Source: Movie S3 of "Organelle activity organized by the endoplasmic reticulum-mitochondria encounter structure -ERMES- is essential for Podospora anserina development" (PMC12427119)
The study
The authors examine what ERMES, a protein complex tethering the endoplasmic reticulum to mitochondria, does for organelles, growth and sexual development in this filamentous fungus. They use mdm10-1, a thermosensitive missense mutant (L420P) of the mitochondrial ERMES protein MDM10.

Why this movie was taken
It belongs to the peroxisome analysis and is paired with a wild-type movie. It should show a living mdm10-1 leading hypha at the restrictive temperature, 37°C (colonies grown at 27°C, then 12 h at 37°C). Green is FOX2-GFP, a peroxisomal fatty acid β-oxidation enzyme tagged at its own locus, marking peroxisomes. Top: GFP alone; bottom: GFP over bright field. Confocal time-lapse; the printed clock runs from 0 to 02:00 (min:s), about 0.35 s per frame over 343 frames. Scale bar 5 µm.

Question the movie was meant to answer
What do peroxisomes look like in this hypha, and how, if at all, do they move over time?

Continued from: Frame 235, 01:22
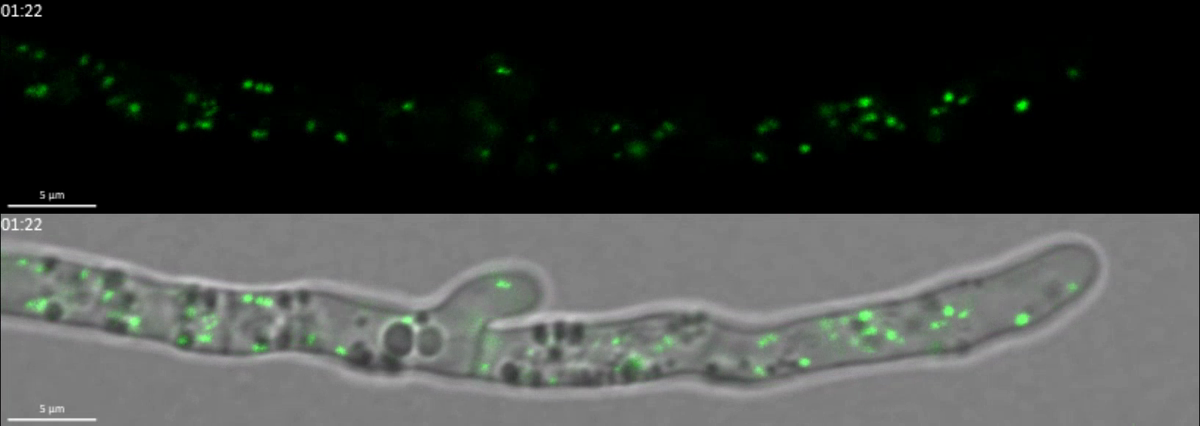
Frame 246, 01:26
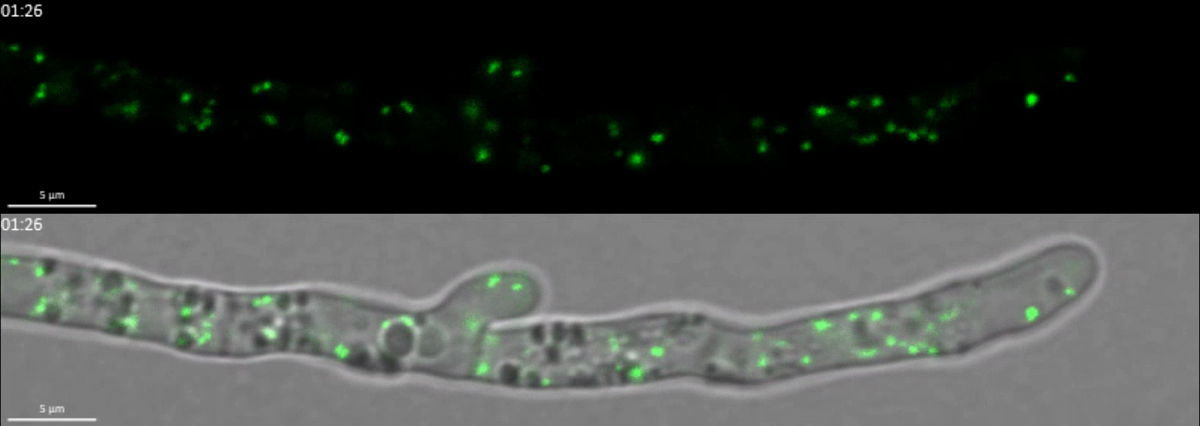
The mutant's peroxisomes mostly rearrange locally, again favouring lines along the cell axis. Behind the apex, the cluster first packs together at 01:23, then spreads. By 01:26 several peroxisomes form a broken row of about 4 µm nearer one flank, while three line the other side. Shared tracks, probably microtubules, or narrow lanes between larger organelles could explain this; focal change may also add or remove members.

Contacts form and break elsewhere. In the branch, a touching pair gradually separates to about 1.4 µm, through reversible contact or the end of a division. Behind the large spheres, one peroxisome moves about 1.4 µm tipward over three seconds to meet a nearly stationary one; fusion is not shown.

The peroxisome that ran out of the dome creeps back only about 0.5 µm tipward, then rests, so its run was not quickly reversed. A dark granule appears in the dome by 01:24 and stays, having arrived or come into focus. The large peroxisome in the granule-packed stretch sharpens almost in place. The apex has not measurably advanced.

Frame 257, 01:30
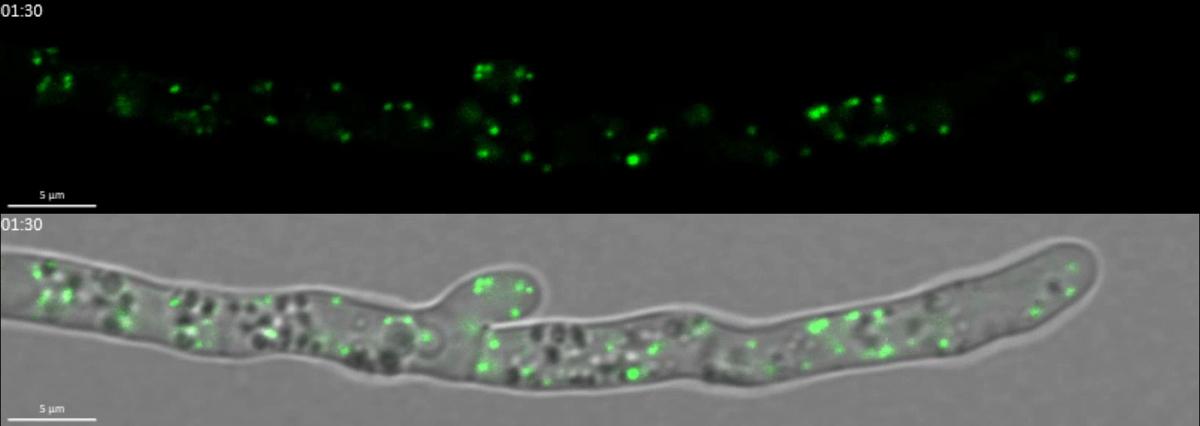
The mutant makes one of its longest runs here. At the rear of the tip region two peroxisomes meet by 01:27; one stays, while the other leaves rearward, covering about 5 µm in just over 3 s at about 2 µm/s. It enters the granule-packed stretch and stops against a stationary peroxisome there. So crowded cytoplasm does not block transport, and meeting did not lead to fusion. In the branch, a peroxisome emerges from the blurred patch at its base and steps about 1.7 µm inward within a second, so peroxisomes reach the branch from the compartment behind the septum.

Behind the apex, others gather around a shared region rather than along a single line. By 01:27-01:28, peroxisomes along the two flanks form a broken ring about 3 µm long with a dark rounded body inside. A vacuole, nucleus or granule group probably keeps them to the margins, so organelle crowding may explain some of the lines I attributed mainly to microtubule tracks. Ahead of the ring, a tight group opens into a row of about three.

In the dome, a third peroxisome emerges and the brightest dims nearly in place, probably focal changes. The large peroxisome in the granule-packed stretch stays put, and the apex has not measurably advanced.

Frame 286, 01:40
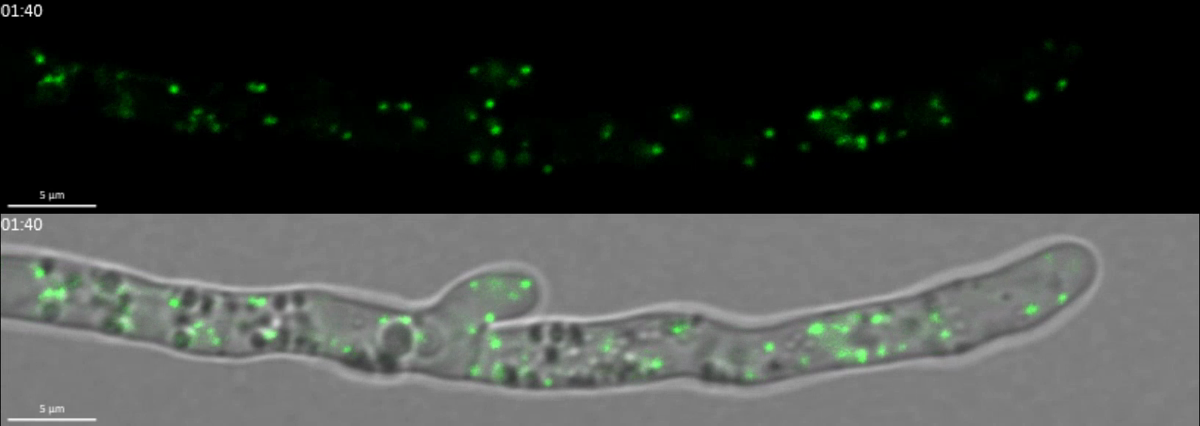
A run reverses first: after touching the stationary peroxisome in the granule-packed stretch, a peroxisome leaves it by 01:30 and moves more than 3 µm tipward in about a second, back toward where the rearward runner came from. If it is the same organelle, it switched direction within about a second, as expected of cargo on a microtubule or a moving endosome.

At the branch base, the peroxisome that had stepped into the branch slips back about 1.2 µm by 01:32, then holds still in the branch mouth. Others line up across the trunk below it to 01:40, gaining and losing members, but most of them lie on the apical side of the septum. One shared track is therefore unlikely; peroxisomes gathering on the two faces of a septum fit better, whether held there or simply stopped by it.

The ring behind the apex tightens and reopens yet is still recognisable ten seconds on, supporting confinement around a lasting organelle. Peroxisomes on the rim of the large sphere likewise hardly move. Within the branch, by contrast, a compact group spreads by 01:33, gathers twice more, then scatters. The large peroxisome in the granule-packed stretch blurs by 01:33 and is lost by 01:40, most likely through leaving focus. The apex has not measurably advanced.

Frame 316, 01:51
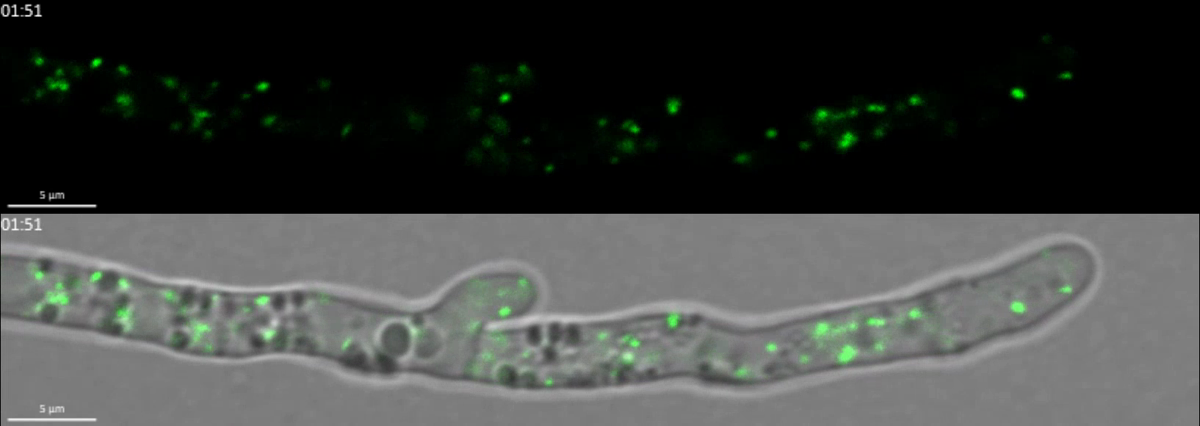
Peroxisomes in the mutant also move slowly within the branch. The one in the branch mouth holds still until about 01:44, then creeps nearly 1 µm farther in by 01:51, at barely 0.1 µm/s. Such a slow drift fits cytoplasmic mixing or squeezing past neighbours better than a sustained motor run. Those below it fade nearly in place, probably leaving focus; most lie across the septum, so they are not a queue for the branch. At the branch tip, one visible peroxisome becomes a pair by 01:44 and a beaded row of three by 01:47-01:49, through regrouping, focal entry or both.

Short directed steps continue elsewhere. In the granule-packed stretch, one moves about 2 µm tipward in roughly a second at 01:41. Nearer the tip, one steps about 1 µm rearward around 01:46, and another, behind it, sharpens at about 01:50 and starts rearward at about 1.5 µm/s, while neighbours stay, arguing against shared flow.

The ring behind the apex opens into an axial row of about 5 µm and a compact patch toward the opposite flank, so this confinement loosens within about 20 s. The apex has not measurably advanced.

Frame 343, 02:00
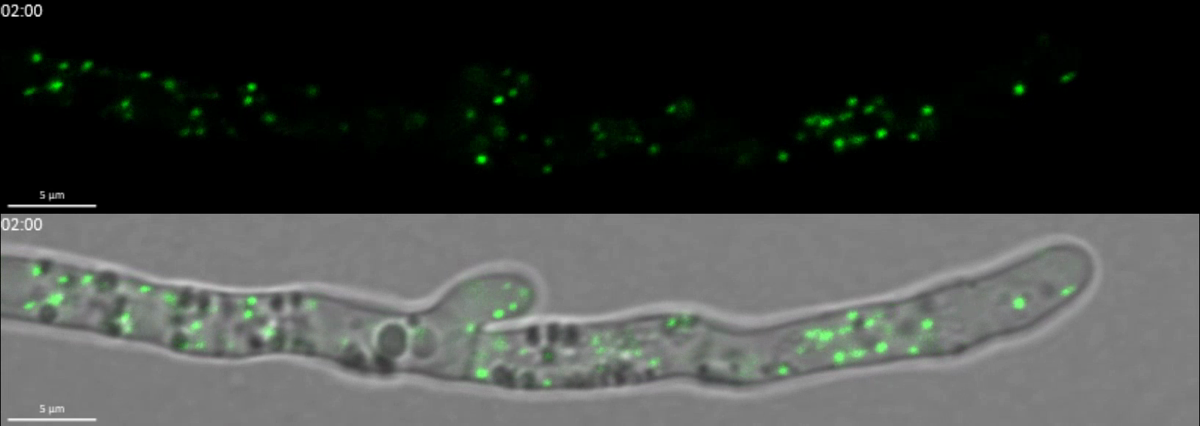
The mutant's peroxisomes stay separate and mobile to the end, and one near the front reverses direction. After emerging about 01:53, it creeps less than 1 µm tipward by 01:57; then it moves about 3 µm rearward in two quick steps over some 2.5 s, and can be followed throughout. In the granule-packed stretch another sharpens at about 01:54, then runs some 2.5 µm rearward within 1.5 s and stops. A third steps nearly 2 µm rearward by 01:53 and lingers. Neighbours hold still, so these are brief motor engagements rather than flow. The compact patch loosens into separate puncta, again contact rather than fusion.

Along the apical side of the septum, peroxisomes reappear in nearly their former places by 01:57, supporting focal loss earlier; three then line up within the branch by 02:00. The dome pair stays put.

So after 12 h at 37°C, peroxisomes still import FOX2 and move, mostly locally with occasional runs. Only comparison with wild type can show whether this is normal. The apex never measurably advanced, although wild-type *Podospora* tips extend about 4 µm per minute in good conditions (PMC8546617); the mutation, heat or mounting could explain this.

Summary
This hypha keeps many separate peroxisomes that import FOX2, and it redistributes them by local jostling punctuated by fast transport. Clusters, rods and rows repeatedly formed and resolved into puncta (30-45 s, 53-59 s, 01:18-01:30), so contact is likelier than fusion. Rows along the cell axis suggest shared tracks, probably microtubules, but the ring around a dark body at 01:27-01:40 shows that larger organelles probably also confine peroxisomes.

Fast runs of about 3-5 µm at roughly 1-4 µm/s recurred: rearward at 12-14 s, 26-29 s, 01:01-01:02, 01:03-01:05, 01:26-01:30 and 01:57-02:00, out of the dome at 01:19-01:21, and tipward at 28-30 s, 48-50 s and 01:30-01:31. Neighbours stayed put, favouring motors over bulk flow. The large peroxisome in the granule-packed stretch, which looked confined for 40 s, ran 4 µm at 01:03-01:05. Much apparent appearance and loss was focal change, including the apparent tipward jump at 01:12.

The tip did not measurably extend. The hypha slid rearward by about 1.4 µm, but the background slid equally, so this is drift of the field; it adds only about 0.1 µm of false rearward creep per 10 s and cannot mimic the runs.

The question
The movie answers it clearly for form and behaviour, and partly for transport. Peroxisomes are numerous, mostly round puncta about half a micrometre across, spread unevenly through trunk and branch and sparse near the apex (0000, 35, 01:03, 01:26, 02:00). Most jitter, regroup or rest; a few at a time make short, fast runs, more often rearward than tipward. Import and movement therefore persist after 12 h at 37°C. A single focal plane and crowding make identities, run frequency and number uncertain.

The movie preceding it, with the same layout and length and apparently its pair, looks different: many of its labelled structures are elongated, up to several micrometres (about 45% are more than 2.5 times longer than wide, against 5% here), and its tip extends at nearly 2 µm/min. If it is the wild type, the mutant's peroxisomes are rounder and its tip stalled; yeast lacking Mdm10 likewise has about twice as many peroxisomes (PMC6433259). However, wild-type *Podospora* peroxisomes are described as punctate and become elongated when fission fails (PMC7175800), and neither movie prints its genotype, so the assignment needs confirming. One hypha of each cannot show an effect of mdm10-1.

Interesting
1. The tip did not extend for two minutes while organelles kept moving. Growth arrest may be separable from peroxisome transport. I am confident of the arrest, not its cause: mutation, heat, imaging or mounting. The paired hypha grew, so imaging alone is less likely to blame. Test by measuring tip growth and the Spitzenkörper with FM4-64 in both strains at 27 and 37°C, with brief imaging.

2. Two thin lines cross the trunk, one at the branch notch and one about 14 µm farther back, and no tracked peroxisome crossed either in two minutes, although they gathered against both. They are probably septa, so the branch is fed from the compartment behind. Whether the pores are plugged or peroxisomes rarely pass is unknown. Test with calcofluor, a Woronin-body marker and photoactivatable cytosolic GFP.

3. Three dark granules beside the branch kept their arrangement throughout, while peroxisomes moved around them. Anchoring or dense cytoplasm could hold them. I am confident of the stability, not the mechanism. Test with lipid and vacuole dyes, then disrupt actin or microtubules separately.

4. Peroxisomes lingered on the rim of a large sphere (01:19-01:40). If it is a lipid droplet, contact could supply fatty acids for β-oxidation; trapping beside a vacuole could look the same. My confidence is low. Test with BODIPY and a vacuole dye, three-dimensional imaging, and contact times after oleate feeding.

